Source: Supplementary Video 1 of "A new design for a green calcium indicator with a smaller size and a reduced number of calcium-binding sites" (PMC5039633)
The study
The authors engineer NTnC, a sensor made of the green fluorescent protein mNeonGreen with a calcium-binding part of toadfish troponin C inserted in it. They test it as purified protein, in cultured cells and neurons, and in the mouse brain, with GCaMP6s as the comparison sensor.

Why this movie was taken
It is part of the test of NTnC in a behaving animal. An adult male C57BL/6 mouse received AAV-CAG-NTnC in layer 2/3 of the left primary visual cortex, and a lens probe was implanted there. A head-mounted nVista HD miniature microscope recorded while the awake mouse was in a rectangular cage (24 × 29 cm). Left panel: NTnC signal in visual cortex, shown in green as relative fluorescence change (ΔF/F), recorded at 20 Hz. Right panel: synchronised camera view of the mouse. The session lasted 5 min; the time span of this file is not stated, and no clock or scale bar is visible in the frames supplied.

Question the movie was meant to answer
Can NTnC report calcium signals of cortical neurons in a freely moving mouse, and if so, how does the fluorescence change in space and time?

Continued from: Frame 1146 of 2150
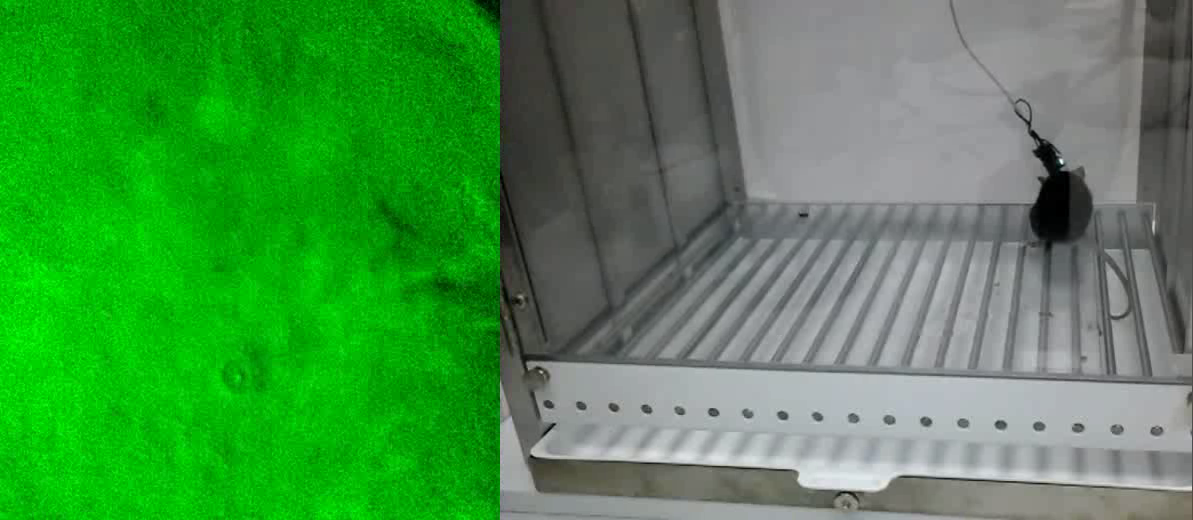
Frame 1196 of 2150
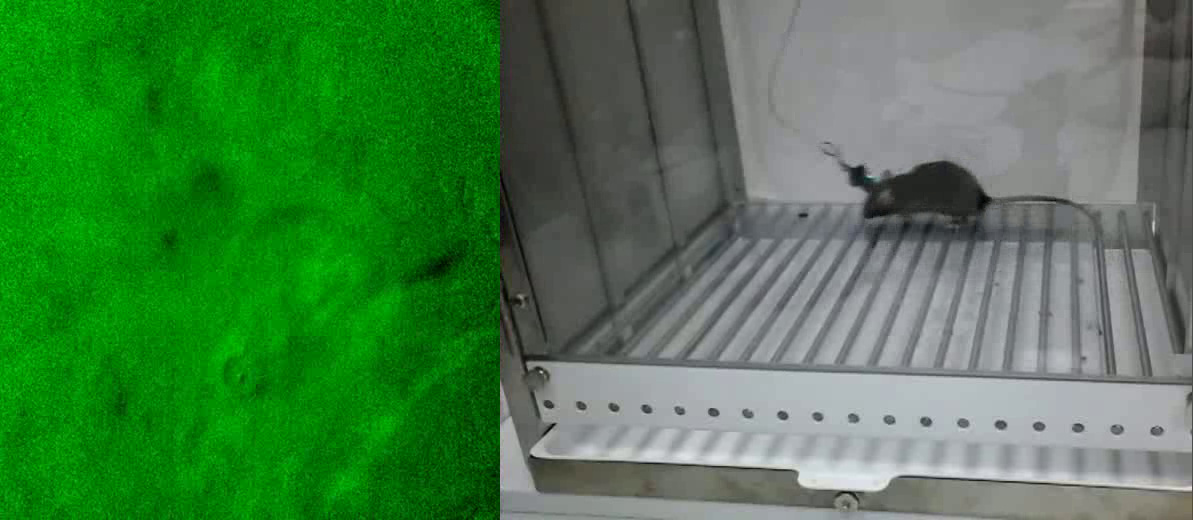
Three layer 2/3 neurons, two left of centre and one in the lower left, probably take up calcium almost together as the mouse sets off along the far wall. Their compact dark spots are absent or weak at 1189–1193, distinct at 1197 and near full strength by 1205. The streaks have not yet shifted at 1197, and the tissue-wide dimming came earlier, between 1171 and 1179, so neither simply accounts for these local changes, which fit inverted NTnC. The lower of the two left of centre is the same site that darkened when the mouse began its previous walk along this wall, around 889. In other mouse studies, visual responses of V1 pyramidal neurons increase during locomotion [PMC5030095], but changing view or head movement could also drive such cells, and recovery is not yet seen.

The broad dimming accompanies the turn away from the wall, after a bright field while the mouse sat almost still. The curved streaks appear at the same time, and the branched marks at the right margin become one oblique dark band. Vessels shifting with the brain, or a focus change, explain this better than calcium entry everywhere, although arousal-related neuropil calcium or blood volume could add to it. Those margin marks are therefore less stable than I said, though still probably vascular.

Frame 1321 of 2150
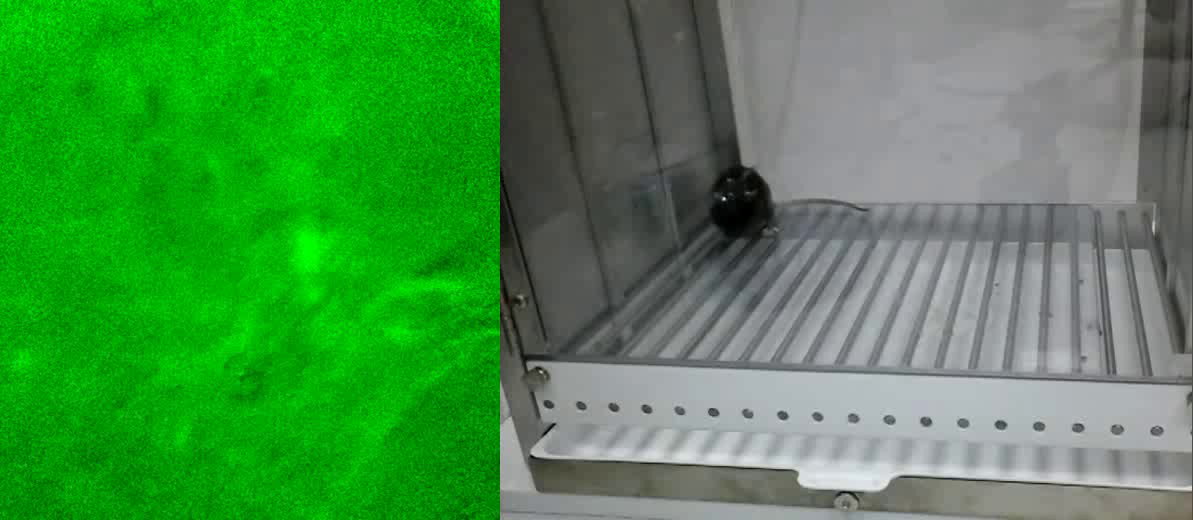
The two layer 2/3 neurons left of centre probably clear calcium as the mouse reaches the far corner, supplying the recovery missing at 1196. Both dark spots are still visible at 1217, have lost about half their contrast by 1229 and are faint by 1241–1253. The lower-left cell that darkened with them recovers more slowly, still dark at 1253 and faint only by about 1301, so shared onset is followed by separate clearance or renewed firing. In the upper left another cell, weakly dark before, deepens at 1277–1289 as the mouse holds its head up in the corner, and one lower right of it darkens between 1277 and 1301. This fits inverted NTnC reporting a change in active cells. A third dark patch, high in the field at 1279, comes and goes with the streaks and is probably displaced tissue.

A site right of centre brightens by 1217, blurs at 1279 and becomes compact and strong between 1309 and 1313, with the mouse tucked in the corner. That could mean calcium below baseline, but the step is faster than NTnC should release calcium, so blood-volume or focus change is as likely. The branched marks at the right margin return at 1217, 1259 and 1279, then become paired bright and dark curves by 1300, which supports vessels displaced with the brain.

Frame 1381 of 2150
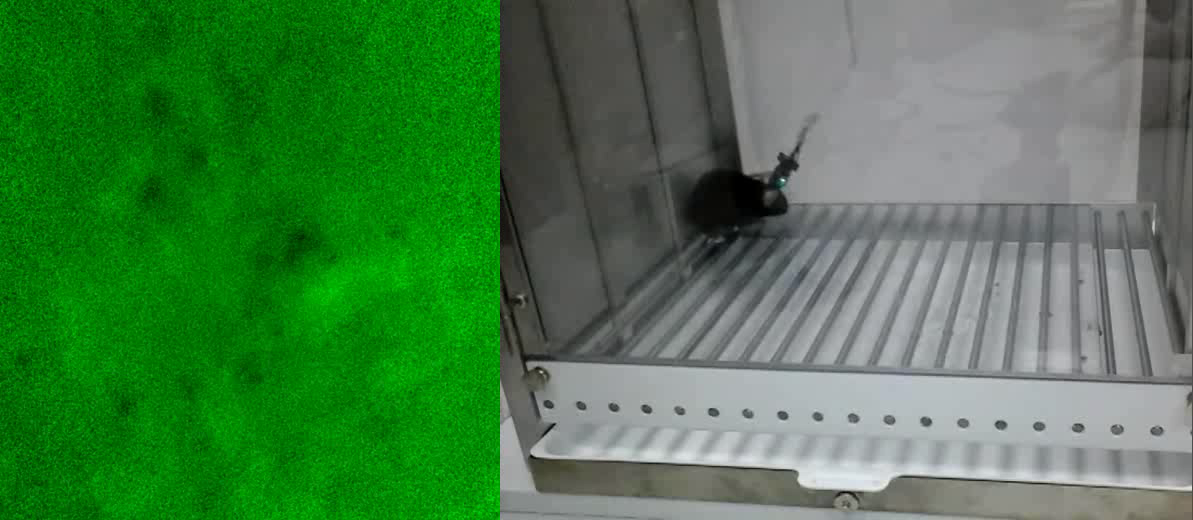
A group of layer 2/3 neurons right of centre probably takes up calcium while the mouse sits nearly still in the corner. The bright site there holds to 1337, weakens at 1341 and gives way by 1345–1351 to a broad dark patch that resolves at 1361–1371 into two or more soma-sized cores within a diffuse halo. The abrupt onset without a posture change favours inverted NTnC reporting local calcium entry: the field around it dims slightly at 1345 but is bright again by 1361 while the patch stays dark. The halo could be neuropil or out-of-focus cells. If ΔF/F is referenced to average fluorescence, often-active cells would look bright when quiet, which lends some support to the below-baseline reading at 1321.

A cell left of centre darkens earlier, by 1341, and stays dark to 1381; its upper-right neighbour joins only by 1371, suggesting separate activity.

By 1381 the mouse turns out of the corner, the whole field dims and the right-margin curves vanish, again suggesting displacement or focus shift. A third dark spot above these two becomes compact only then, so it is weaker evidence.

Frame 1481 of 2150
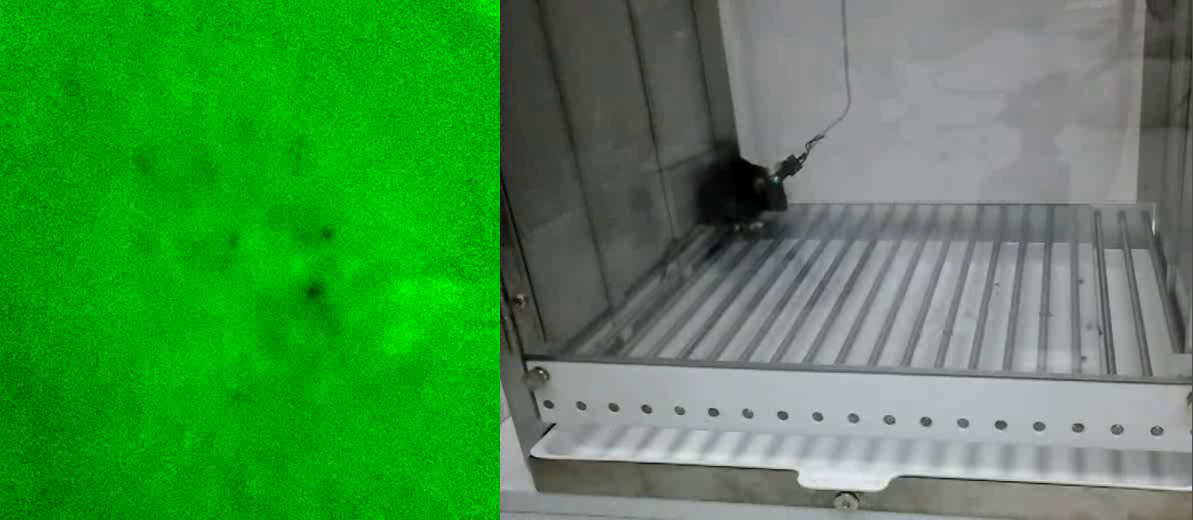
Two layer 2/3 neurons right of centre probably take up calcium on separate schedules while the mouse sits almost still in the corner. The lower cell darkens between 1405 and 1421, weakens only partly around 1453, then deepens again to its strongest by 1481. Its dark spot keeps one place with little visible movement after 1431, which fits continued or repeated calcium entry before clearance, reported by inverted NTnC. The upper cell darkens sharply between 1445 and 1453, peaks near 1469 at the edge of an older diffuse patch, and is already weaker at 1481. A cell left of centre follows another course, darkening between 1421 and 1437, strong through 1453 and faint by 1481.

The streaks sharpen at 1398 as the mouse lifts its head, so displacement still explains them best. The bright streak at 1448 lies beside the lower cell rather than on it, so I now give less weight to my earlier suggestion that brightness there meant a quiet cell.

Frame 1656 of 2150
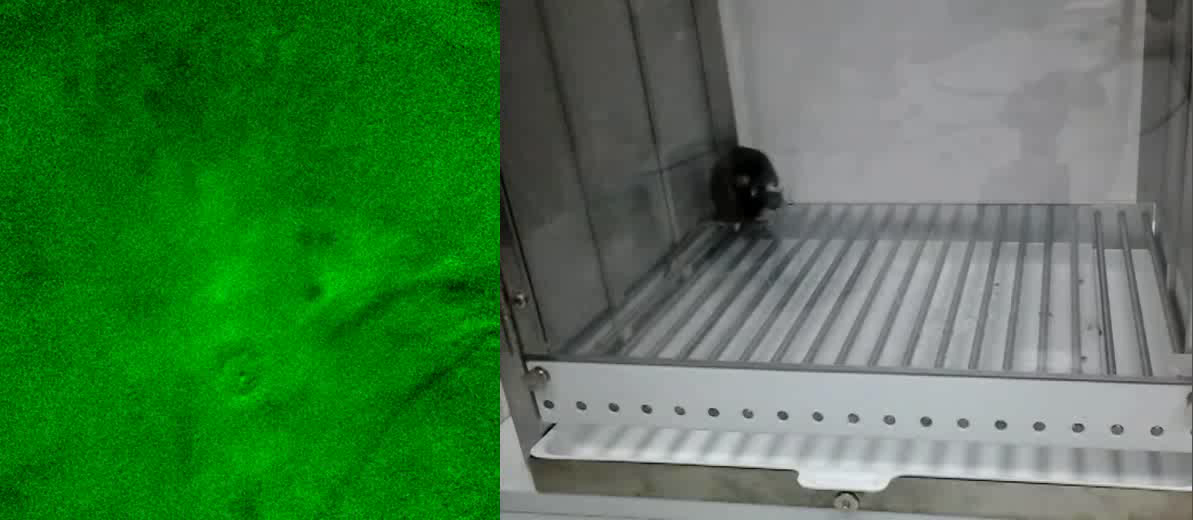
The lower layer 2/3 neuron right of centre probably keeps its calcium raised, or is re-excited before it clears, while the mouse sits nearly still in the corner. Its compact dark spot holds its position from 1481 through 1641 and survives weakly at 1656. Just above it the tissue behaves quite differently: dark at the start, it turns bright between 1497 and 1513, stays bright to about 1565, then becomes dark by 1577, with two adjacent cores at 1598. Because the lower spot neither moves nor fades through this switch, displacement is an unlikely cause, and the sudden darkening fits inverted NTnC reporting calcium entry in a local group that had been quiet. A lower-left cell darkens gradually from about 1525, is clearest near 1569–1577 and recovers by about 1610. An upper-left cell darkens from about 1600 and is strongest at 1641, although the tissue around it brightens at 1627.

The ring and streaks are visible by 1539–1569, before any clear turn, so visible posture cannot explain them alone; slow brain displacement or focus drift probably contributes. By 1656 the mouse has turned its head, the streaks have shifted and sharpened, and the upper-left cell is abruptly paler, so displacement may be hiding it rather than calcium clearing.

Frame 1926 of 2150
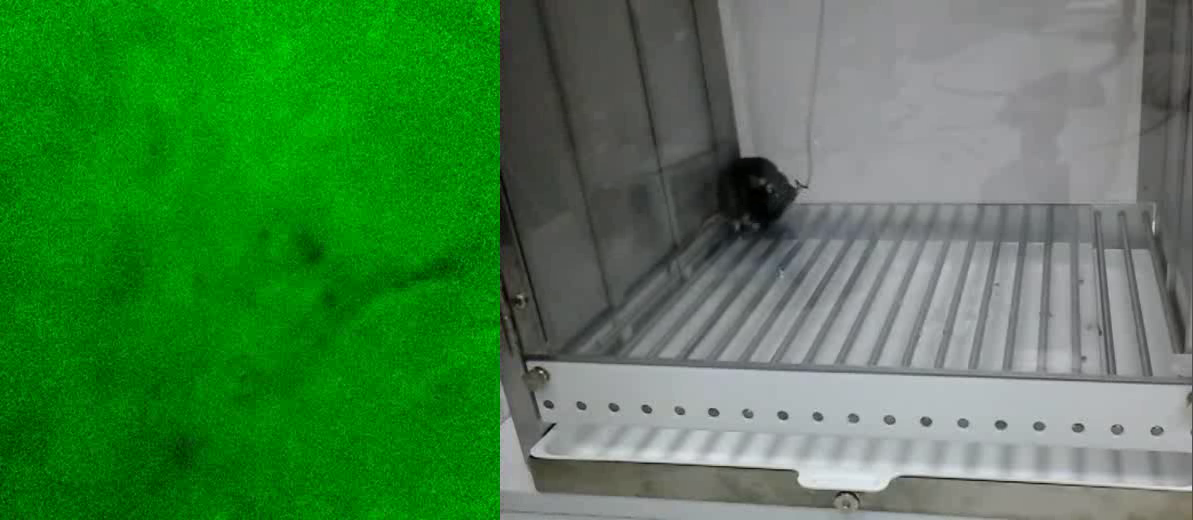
A layer 2/3 neuron in the lower left of the cortical field probably holds raised calcium through most of this interval while the mouse stays in the corner. Its dark spot appears by about 1669, is deepest near 1821–1836 and pales slowly to 1926, always at the same place. It is weakest at 1746 and 1765, but those are moments when the streaks shift most, so displacement probably hides it then. Its persistence at 1881, with the field brighter again, fits a local inverted NTnC signal.

Other cells give shorter responses on their own schedules. In the upper left three neighbours darken in turn, around 1669, 1701 and 1746, and all are faded by 1836. Two sites farther left follow: the upper darkens from 1801 to 1836, and the lower, after a brief response near 1729, darkens again by 1881; both blur by 1926. Right of centre, two cells darken together between 1753 and 1777; the upper fades by 1825 and the lower by about 1873, while a compact core between them deepens from about 1849 to 1926. Quick onsets with slower, separate recoveries are what calcium entry and extrusion in individual neurons should produce.

The ring and streaks sharpen at 1746 as the mouse turns into the corner, when the earlier right-of-centre spots are also lost, so displacement or focus shift could be hiding those cells rather than calcium clearing.

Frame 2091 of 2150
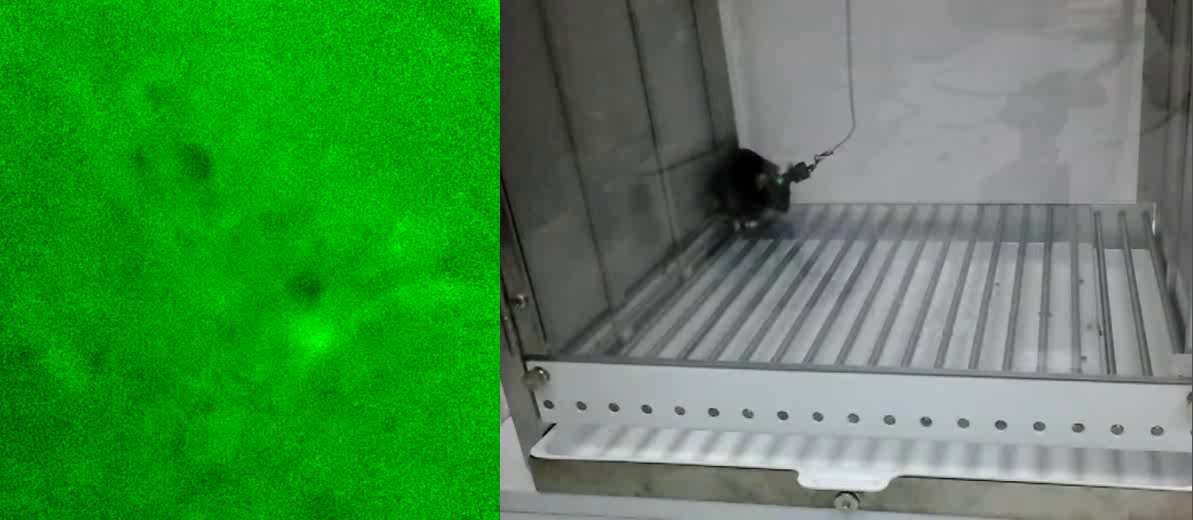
A layer 2/3 neuron right of centre probably takes up calcium late in this interval, while the mouse sits nearly still in the corner. Its upper neighbour, dark at 1926 and 1953, fades by 1981–2009. The lower site is indistinct through 2045, then darkens steadily to a compact spot by 2061 and is broader at 2091, as inverted NTnC should report calcium entry. However, a bright spot grows just below it over the same frames. A quieter neighbouring cell could cause this, but so could a slight shift of one fluorescent cell, so I rank this response as provisional.

The upper-left evidence is better: soma-sized spots, faint at 2063, are distinct by 2077–2091 although the field is bright. The lower-left cell pales gradually through 2009 and is only faint after 2036, completing its slow recovery.

The lower field dims as the mouse turns its head outward at 1953, with sharp streaks. At 2021–2033 the mouse turns its head briefly and the streaks swing over; the broad dimming follows at 2036, as the head returns. Displacement or focus change may therefore contribute there, along with blood volume or neuropil calcium. The cell right of centre darkens only after that swing is over, which makes motion a weaker cause of its onset.

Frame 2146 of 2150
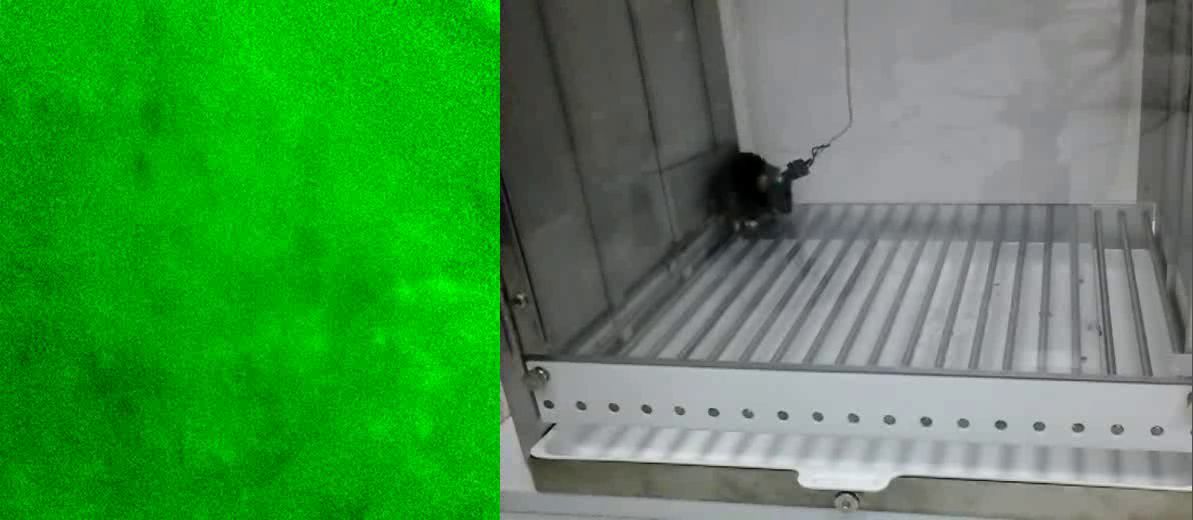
One upper-left layer 2/3 neuron probably clears its calcium while the mouse stays almost still in the corner. Its soma-sized dark spot is strong at 2091–2105, weakens by 2109 and is lost by about 2130. It remains absent at 2137, when the whole field is dim, so tissue brightening alone does not explain the loss. A neighbour above darkens between 2093 and 2101, is strongest at 2113 and is still clear at 2137, and a smaller one to its left stays visible throughout. Such different courses within one small group fit inverted NTnC reporting separate calcium entry and extrusion, and a tissue shift would have moved all three.

The cell right of centre also recovers, weakening from about 2093 and faint by 2121. The bright spot below it becomes faint by 2100 but is plain again at 2121, when its dark partner has nearly gone, which weakens my earlier idea that one shifted cell made both.

The field brightens by 2119, dims by 2137 and brightens again with little posture change and no matching swing of the streaks, so blood volume, focus or neuropil calcium is more likely than sideways displacement. Overall, the movie supports local NTnC signals during free behaviour, but ties none firmly to a particular action.

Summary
Layer 2/3 neurons of visual cortex carry NTnC in a freely moving mouse. Firing should admit calcium, which binds the troponin C domain. In published work this dims mNeonGreen, and extrusion restores the signal. The movie supports that sign: sudden local changes are mostly darkenings, whereas in the paper's GCaMP6s movie they are mostly brightenings.

Small, changing sets of soma-sized sites darkened quickly and recovered more slowly. A cell below centre darkened at 393–417 and was half recovered by the early 440s. An upper-left cell jumped at 1017–1025 and lost half its contrast by about 1066. Three cells darkened together at 1193–1201 as the mouse set off, and cleared separately. While it sat in a corner, neighbours right of centre followed separate courses (1345–1656). An upper-left cell cleared between 2105 and 2133.

The mouse explored, reared at 953–1001, walked, and later stayed mostly in one corner. Streaks, ring and field edge shifted together, as displaced tissue would; one dark patch high in the field followed them. Tissue-wide brightness mostly did not, so focus, blood volume or neuropil calcium is likelier there.

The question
Yes, with limits. NTnC probably reports calcium in cortical neurons of a freely moving mouse, as local, reversible dimming at soma-sized sites. The best evidence is the transient at 393–461, onsets at 1193–1197 before the streaks shift, and separate timing in neighbours at 1421–1577 with little movement. In space, few sites are dark at once, and membership changes. In time, for about 20 events the typical onset takes about 12 frames and half-recovery about 28. If file frames are the 20 Hz samples, these are roughly 0.6 s and 1.4 s. Purified NTnC releases calcium with a half-time of 3.0 s, in a fast and a slow phase [PMC5812234], so quick partial recovery with a long remainder is plausible. Some sites stayed dark for hundreds of frames, through repeated firing or another cause. The movie cannot prove cell identity or firing, and displacement confounds some sites during movement.

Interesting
First, one cell left of centre darkened clearly only twice, at 889 and 1197, each time as the mouse began walking along the far wall. It may respond to locomotion, the turn or the view. Two coincidences make confidence low to moderate, and setting out across the floor (441–481) did not evoke it. More walks in light and darkness, with head tracking, would test this.

Second, a patch right of centre switched between bright and dark, with sharp darkening at 465–469, 805–809, 1341–1349 and 1565–1577. A local group alternating between quiet and active is possible. But it brightened within one step at 753–757 and 1309–1313, faster than NTnC should release calcium, so blood volume, focus or video compression may contribute. Confidence is low. Two-photon imaging with a calcium-insensitive red marker would separate these.

Third, the whole field changed brightness with little posture change (838, 2119–2137) and usually without streak movement. In mouse cortex expressing GFP, blood alone changes fluorescence [PMC12119086]; arousal-related neuropil calcium could also act. Imaging haemoglobin reflectance and a calcium-insensitive fluorophore with pupil size would test this.

